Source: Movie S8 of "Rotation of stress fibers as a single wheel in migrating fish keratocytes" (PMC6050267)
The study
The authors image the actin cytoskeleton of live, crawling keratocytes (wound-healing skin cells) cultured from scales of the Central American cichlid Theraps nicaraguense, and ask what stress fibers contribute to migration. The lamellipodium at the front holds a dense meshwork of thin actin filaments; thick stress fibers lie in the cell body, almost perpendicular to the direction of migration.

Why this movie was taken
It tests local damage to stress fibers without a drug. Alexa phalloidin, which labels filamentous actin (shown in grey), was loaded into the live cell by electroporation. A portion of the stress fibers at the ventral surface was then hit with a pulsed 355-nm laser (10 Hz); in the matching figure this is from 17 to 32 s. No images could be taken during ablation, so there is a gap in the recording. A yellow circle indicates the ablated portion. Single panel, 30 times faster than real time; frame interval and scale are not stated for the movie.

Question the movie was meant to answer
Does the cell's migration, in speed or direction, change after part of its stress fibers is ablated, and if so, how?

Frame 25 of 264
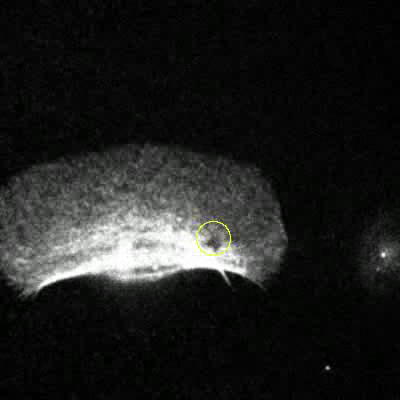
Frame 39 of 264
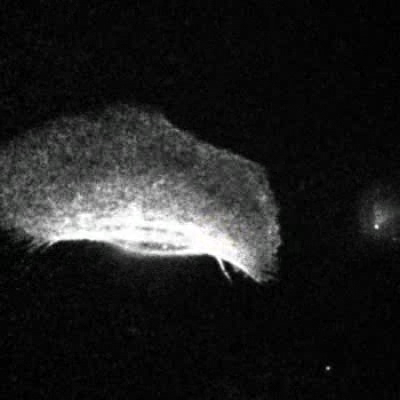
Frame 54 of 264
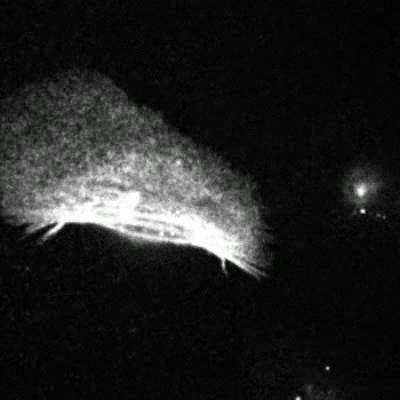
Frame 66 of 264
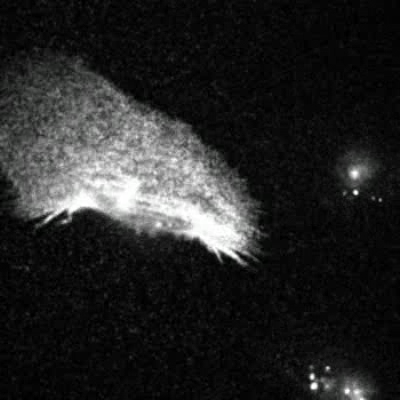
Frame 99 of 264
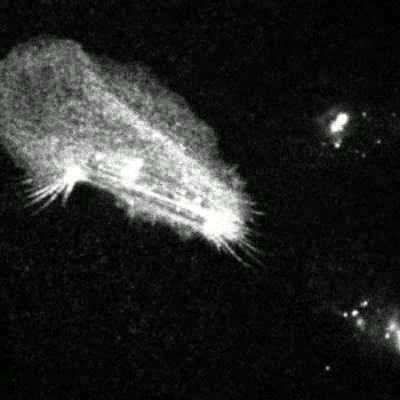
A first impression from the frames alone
The pivot corner sits almost on the irradiated patch of substrate and stays there until it releases. The circle marks a fixed place on the substrate. In frames 25-39 the ablated rear advances until it reaches about the trailing side of that place, then nearly stops. From about frame 76 the bundles converge on a dense actin focus, by eye within roughly one circle radius of the old laser position, with anchored strands just outside it. The cell swings around this place until about frame 196. Loss of stress-fiber tension could slow adhesion release there. The coincidence also allows another cause: the pulses may have altered the glass, its protein coat or the ventral adhesions, leaving a sticky spot. The turn would then come from local pinning as well as, or instead of, lost tension. The notes call the corner an anchor but do not compare it with the laser position. The off-fiber control argues against this only if its cell body and rear crossed the irradiated spot at an equal dose.

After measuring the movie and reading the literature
Cut cell pivots near its laser spot
In one fish skin cell, the flank whose stress fibers were cut by laser stopped moving several micrometres short of the laser spot and the cell swung around that corner, while in one control cell the rear crossed a similarly irradiated spot without stopping, so a sticky laser mark is unlikely but not ruled out.

What cannot be tested comes first: nothing here images adhesion or tension, no bare glass was irradiated, and only one on-fiber movie exists. The cause of the pivot is therefore inferred.

A keratocyte grows at its front while contractile bundles free its two rear corners. In this one cell, bundles on the right flank were hit by laser and the cell then swung around that flank for minutes. The first reader saw that the pivot lies almost on the laser spot and asked whether the laser had left a sticky patch.

The coincidence is real for the bundle focus: it stays within about 1.3 circle radii from frame 39 to 196, leaving out the edge-hit frames. The disc stays covered while its mirror on the same cell's uncut flank empties by frame 68. The described approach is not right. The outer flank moved at 15.5-19.5 um/min before the laser and had stalled by the first sharp frames, with its edge 6-7.5 um behind the laser centre, at every threshold tried. It did not have to reach the patch to stop. Strands reach well outside the circle, but they slide about 7 um toward it over frames 68-184 while the focus stays. That goes against calling those tips the pivot and leaves some room for a hold nearer the spot.

The off-fiber control, S9, also tests the substrate. A disc of the same size was irradiated somewhat longer and showed a dark actin hole. The rear of that one cell crossed it and emptied it on the same schedule as the mirror disc, at three thresholds. Two reservations: the irradiated side lagged mildly before reaching the disc and recovered, and slow drift of up to about 10 px is possible. Dose at the glass is unknown.

The ordinary account fits best, at about 65%: the cut flank failed to pull its rear free and the other side advanced. The focus is near the laser because the laser was aimed at the end of those fibers. Local damage to membrane or adhesions is the main rival. The uncut flank slowed too, slow untreated cells show similar strands, the actin hole refilled quickly, and in Fig 5E only about 4 of 10 ablated cells clearly turn toward the cut.

The source reports slowing and turning with much this explanation, and a 2025 review repeats it. Neither locates the pivot. Imaging vinculin during the swing, and cells crawling over bare irradiated glass, would decide.

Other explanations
1. Laser-altered glass or coat pins the cell (about 8%). For: focus within 1.3 r for minutes; strands shorten toward the spot. Against: 1 of 1 S9 cell crossed such a disc without stopping; outer flank stalled before reaching it; 6 of 10 cells in Fig 5E do not clearly turn to the spot. Not excluded: beam width, focus depth and dose at the glass are unknown, and S9 speckles advance about 0.5 px/frame in all windows, so its true patch may lie some 10 px off the drawn circle by f56; the rear still moves on through that region.
2. Local damage to ventral adhesions or membrane, or a wound response (about 20%). For: circle intensity rises from 1.36 to 2.1-2.3 times the cell mean from f25 to f46; both S8 flanks slow; S9's irradiated side lags, 7.5-9.0 um/min at x=100 against 11.1-13.0 at x=260 in f35-60, then recovers, the lag beginning before its rear reaches the circle. Against: S9 damage did not pivot that cell; the S8 rise is partly the bundle arriving and is saturated.
3. Spontaneous turn or phototoxicity (about 7%). For: whole-cell slowing; slow untreated cells in S5 trail similar strands. Against: abrupt stall on the cut flank, which had been the faster one; the 13 unablated cells drift less (Fig 5F).

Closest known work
Nearest, opened: PMC6050267 (source): turn toward the cut side and loss-of-function account. PMC12582641 (review, opened): same ablation result, asymmetric fiber contraction turns keratocytes, contraction detaches adhesions; cites Roy et al. on local thymosin beta4 (that paper not opened). Left as new: only the description, in one cell, of a minutes-long hinge at the cut flank and the use of S9 as a substrate test. PMC5039689 (opened): actomyosin controls keratocyte rear retraction; no ablation. PMC3086868 (opened): adhesion against myosin sets shape and speed; no local cut. PMC3749209, PMC3711034 (not opened): repair proteins at damaged stress fibers, relevant to refilling only. The one search on laser-modified adhesion found nothing on keratocytes.

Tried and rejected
Brightest-point tracking hit the search-box edge at f143, 175, 181 and 204; dropped. The first window for a fixed bright pixel failed; speckle matching replaced it. Moving spots at right were not used as stage markers, being on separate paths. My earlier wording that strands outside the circle are the fixed anchors was withdrawn: they slide inward. The S9 speckle check recovered an injected 3 px shift as 4 px on a 1 px background. Circle intensity is saturated and not used as proof of adhesion.

